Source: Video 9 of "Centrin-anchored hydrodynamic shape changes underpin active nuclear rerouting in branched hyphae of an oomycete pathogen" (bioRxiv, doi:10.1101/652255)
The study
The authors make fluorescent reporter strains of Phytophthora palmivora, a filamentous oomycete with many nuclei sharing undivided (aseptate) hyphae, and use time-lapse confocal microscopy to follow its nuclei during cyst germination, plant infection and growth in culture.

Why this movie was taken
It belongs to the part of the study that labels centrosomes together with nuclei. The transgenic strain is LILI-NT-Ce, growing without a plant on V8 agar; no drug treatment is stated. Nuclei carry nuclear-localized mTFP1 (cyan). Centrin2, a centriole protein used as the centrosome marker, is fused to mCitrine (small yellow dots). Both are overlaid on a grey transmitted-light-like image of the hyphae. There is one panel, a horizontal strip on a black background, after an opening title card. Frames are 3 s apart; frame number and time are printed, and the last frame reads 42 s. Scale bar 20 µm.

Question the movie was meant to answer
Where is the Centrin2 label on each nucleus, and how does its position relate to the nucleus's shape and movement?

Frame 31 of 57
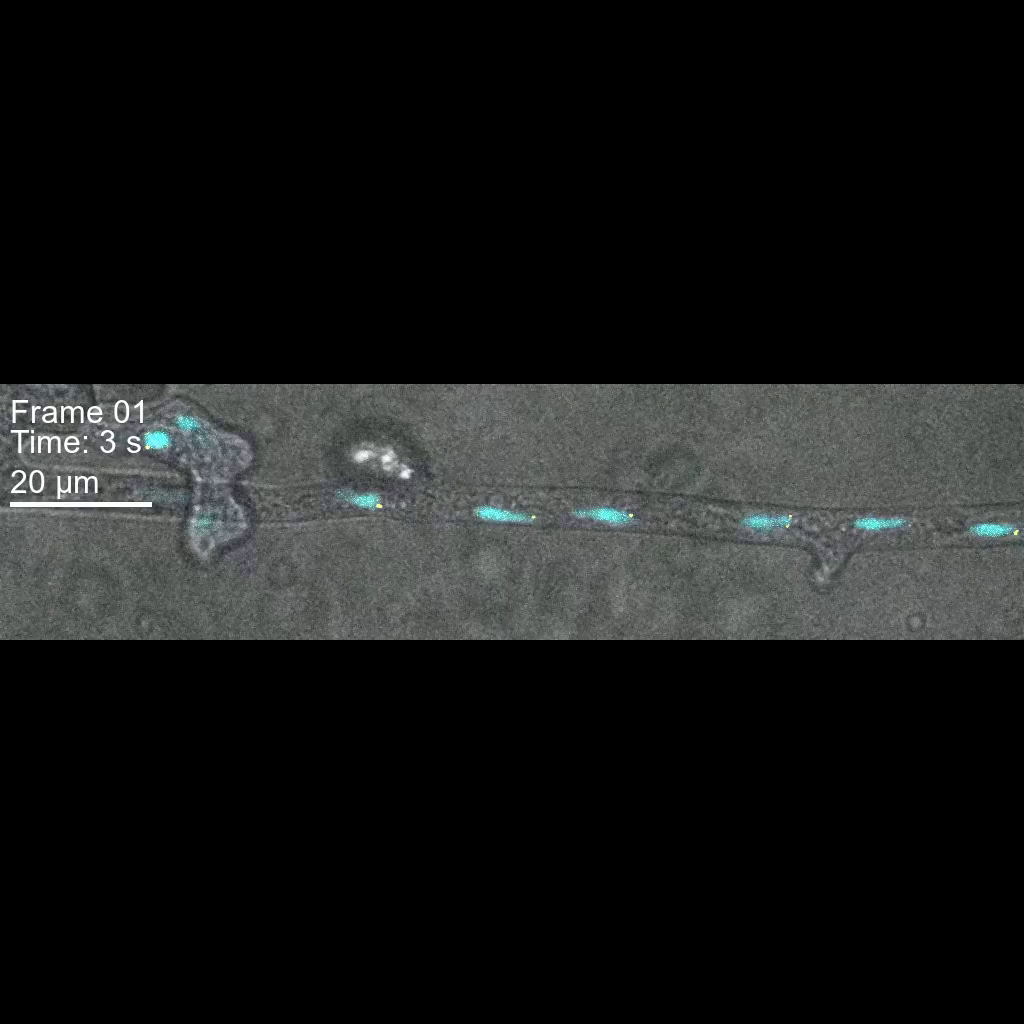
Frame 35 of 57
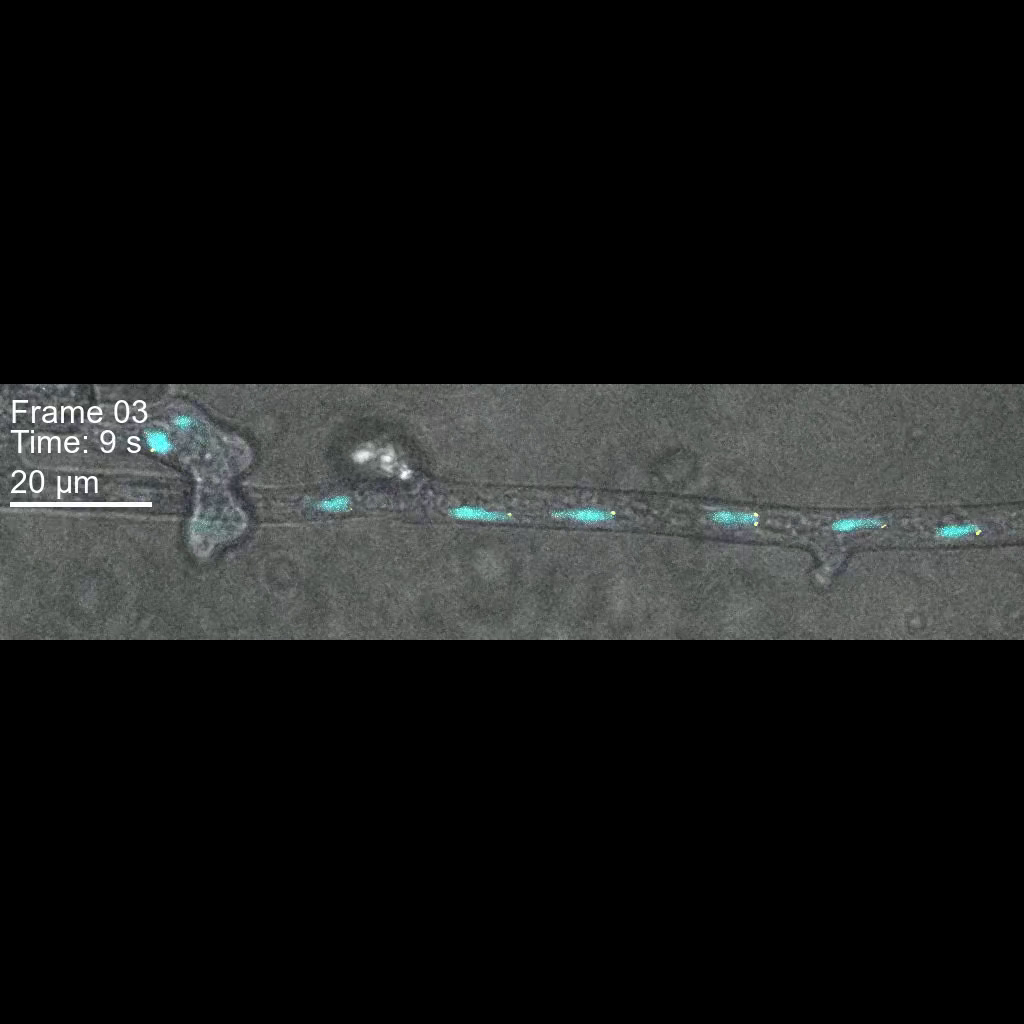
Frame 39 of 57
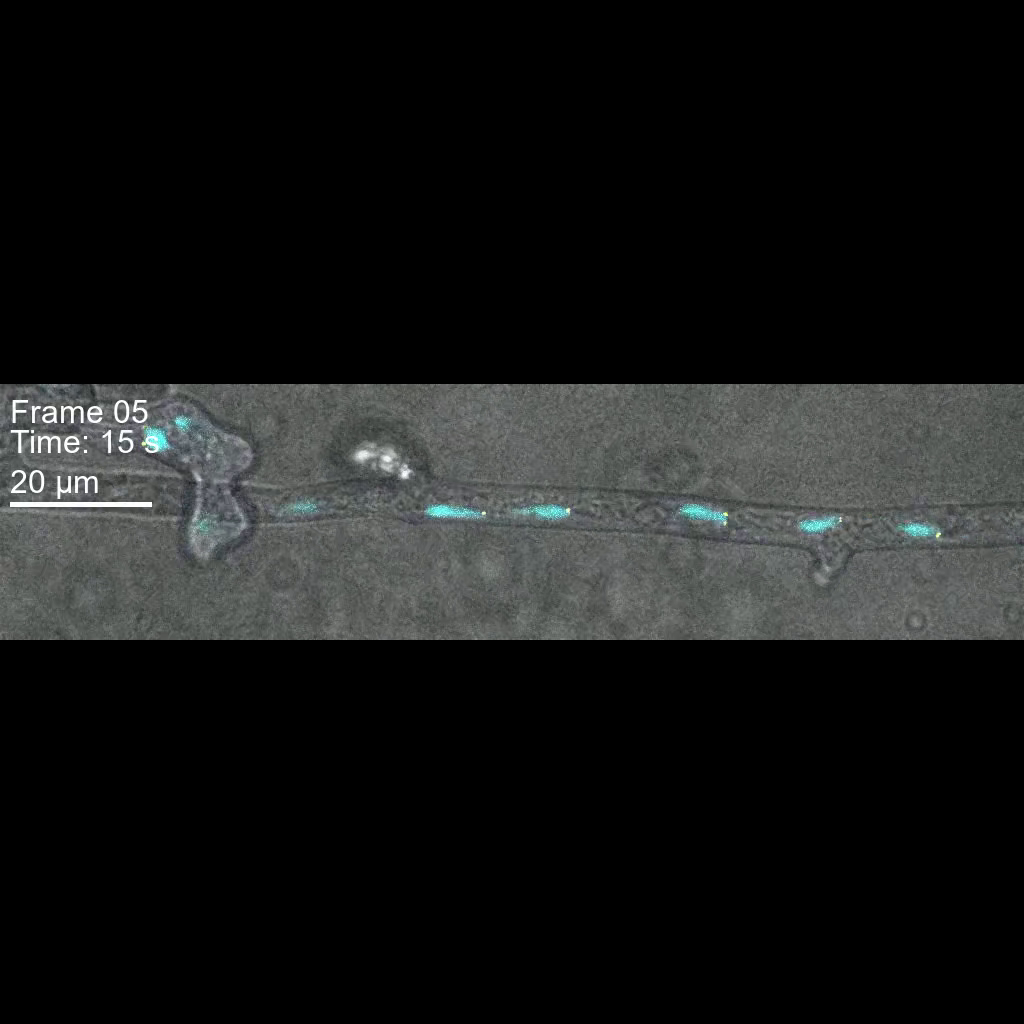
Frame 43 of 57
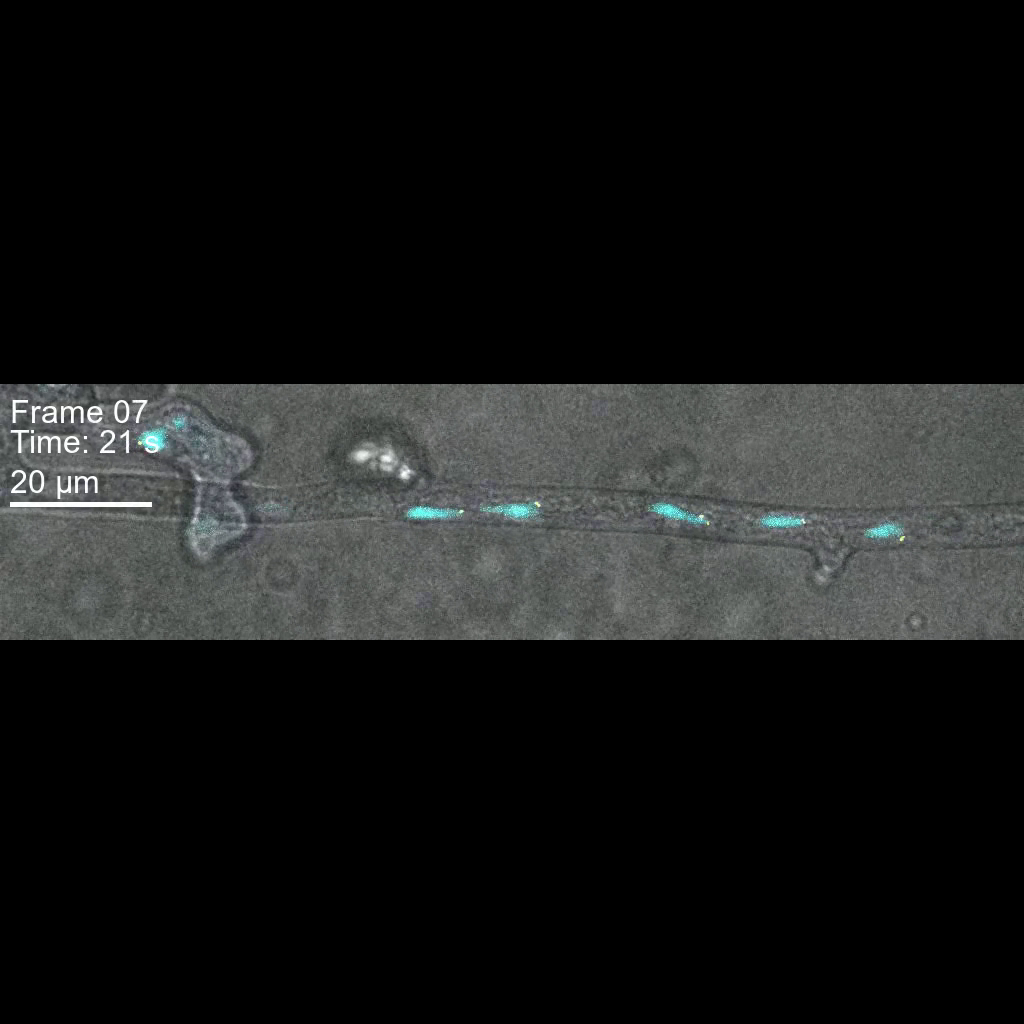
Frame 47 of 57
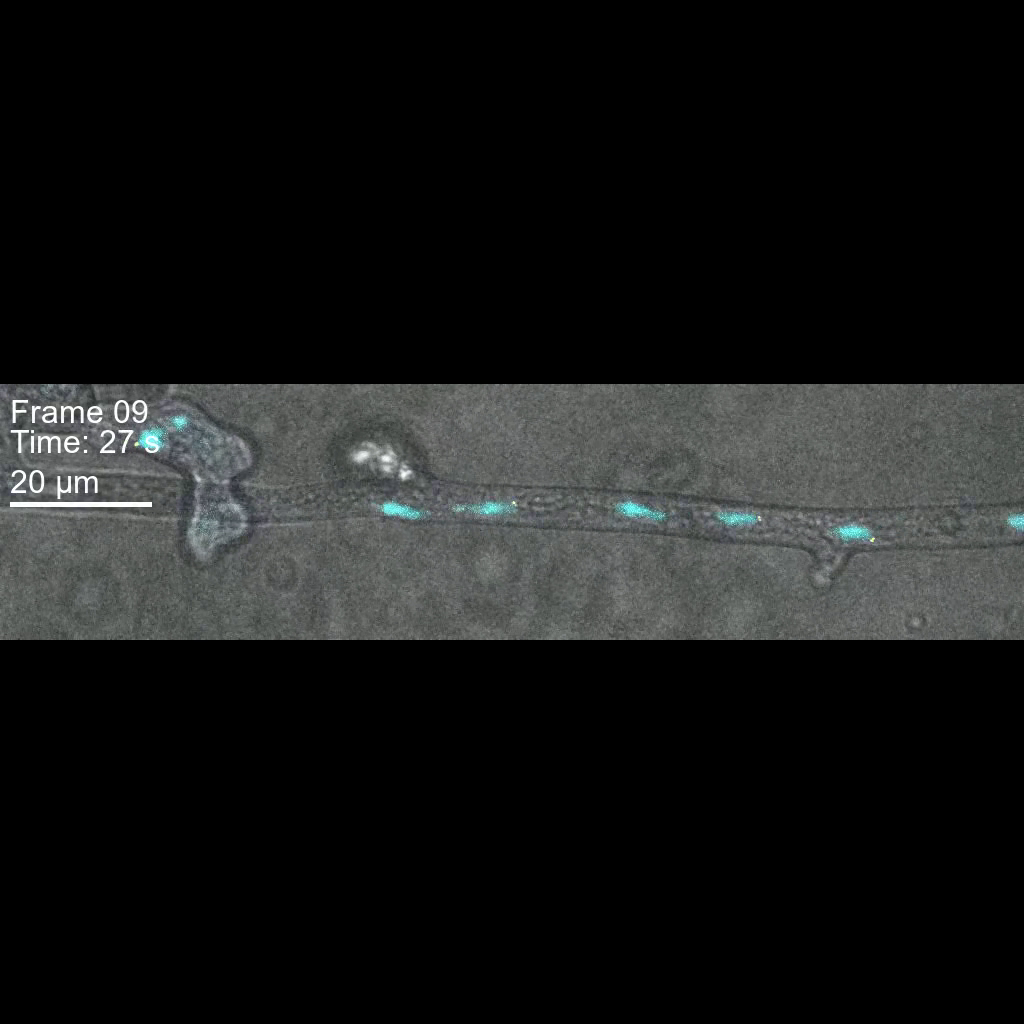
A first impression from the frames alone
Adjacent nuclei almost stall one after the other, then jump, while the nucleus behind moves steadily. Seen: in single 3 s steps, the second nucleus's Centrin2 dot advances only about 0.5-0.7 µm (3-6 s), then about 2.6-2.9 µm (6-9 s). The third's dot moves about 2 µm, then only about 0.5 µm (6-9 s), then nearly 4 µm (9-12 s, about 1.3 µm/s). The third's nuclear body pauses and jumps with its dot. The fourth keeps about 2-2.3 µm per step and the wall stays fixed, so neither a general halt of flow nor stage drift explains it. The two stalls happen at different places along the hypha, so one fixed obstacle does not explain both. The notes mostly measured 6 s steps, which average this out. Inference: each nucleus is held and released on its own, and the jump is faster than the roughly 0.75-0.8 µm/s granule stream, so elastic release, a motor, or entry into faster central flow may add to passive drift. The succession could be a relay between neighbours or chance; there is only one example.

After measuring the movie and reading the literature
One drifting nucleus briefly stalls, then catches up
In one water-mould hypha, one of five tracked drifting nuclei nearly stopped for about three seconds and then caught up, while the granules around it and the nucleus behind it kept moving at an even pace; what held it is not known.

Phytophthora palmivora hyphae carry many nuclei in a shared, flowing cytoplasm. In Video 9 a row of nuclei drifts left with the Centrin2 dot at the rear. The first reader saw two neighbours almost stop in turn and then jump.

The tests that would show a cause cannot be run here: no fast frames, no tether or microtubule label, and no inhibitor movie with Centrin2. What follows is kinematics.

The numbers hold, but for fewer nuclei than the title implies. A whole-nucleus stall and jump occurs in 1 of 5 nuclei, 1 of 60 step pairs: nucleus 3's body moves 2.07, 0.75 and 3.32 µm in successive 3 s steps, its dot 1.89, 0.56 and 3.87 µm. The change is the movie's largest, 4.2 robust SDs. In nucleus 2 the dot and tail stall (0.63, then 2.75 µm) while the body merely slows (1.38, 1.96 µm). Nucleus 4 keeps 2.1-2.3 µm per step.

The reader's own refuting test was whether adjacent granules pause and jump too. They do not: texture around nucleus 3 moves 2.25 µm during the stall and 2.68 µm during the jump, both above a null from unrelated frame pairs, and inserted shifts were recovered in 26 of 26 trials. Narrower windows are noisier (1.8-3.1 µm). A halt of flow or a timing fault common to the frame is therefore excluded. A fault confined to one nucleus is not, because the event is a single displaced time point with full catch-up.

Beyond this the reading weakens. A hold at the rear end is suggested by the dots, and by 7 of 9 slow and 6 of 6 fast steps, but the trailing edge is the more variable end in 5 of 5 nuclei, which would produce the same pattern. The jump exceeds granule motion only modestly; faster central flow is not supported; a relay has no statistical support. Nucleus 4 later crosses nucleus 3's stall stretch steadily, against a persistent obstacle but not against a passing snag.

The best explanation, at about even odds, is a short individual hold and release. The source paper already shows nuclei that stop in the flow, stretch and rejoin it (Fig 4), plots such slowing at 15 s intervals (Fig 5H) and draws the centrosome as a rear anchor (Fig 8). What is left as new is one seconds-long event compared with local granules. Movie 5 gave one weak candidate. This is a new case of a known kind, seen once.

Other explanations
1. Friction, contact or crowding with unseen material, 27%. For: the nucleus lies about 5 px below the axis, and no tether is visible. Against a persistent fixed obstacle: nucleus 4's centroid later crosses x 570-610 at 2.42, 2.17 and 1.90 µm per step, and nucleus 3 crosses nucleus 2's stall stretch at 1.62-2.03; one later passage each.
2. Timing or focus fault confined to one nucleus, 18%. For: it is a single displaced time point with exact catch-up; Methods mention Z-stack projection in general. Against: the Video 9 legend says frames; shape and dot look normal. Dropped, repeated or unevenly timed whole frames are excluded by the steady granules and nucleus 4.
3. Active pull, elastic spring, or faster central flow, 5%. The body jump (3.3 µm) exceeds the local granule estimate (2.3-3.0) only modestly. Flow profile is flat (2.25-2.68) and distance from the axis unchanged.
4. Relay between neighbours: no support, p = 0.17-0.96, five nuclei, low power.

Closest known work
Nearest: PMC6775453 (mBio version of the source, opened in part). Same: single nuclei stop in the flow and later rejoin it, with a centrosome-mediated anchor proposed. Different: longer holds with marked stretching, no granule comparison, no catch-up jump. Left as new: one seconds-long event set against local granules. PMC7600787 (opened): no searched term matched. PMC2694278 and PMC7921805 were seen only as search listings; cytoplasmic streaming in Neurospora, and pauses of sperm cells in pollen tubes. Primary Neurospora and Aspergillus papers cited by the source were not found in the open search.

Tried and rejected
Dropped or repeated frame and stage drift (rejected). Granules stalling with the nucleus (rejected with null and inserted-shift control). Faster central flow (not supported). Persistent fixed obstacle (unlikely). Relay (no support). Rear-end hold as a firm claim (withdrawn: the trailing edge is noisier in 5 of 5 nuclei). Movie 5, first run: five events on one frame pair with zero displacement, discarded; in the rerun without red subtraction one event was a merge with a neighbouring nucleus. Later dot steps of nuclei 2, 4 and 5 are unusable because the detector picked background. Granule estimates at frames 37-39 are below the null and unused.

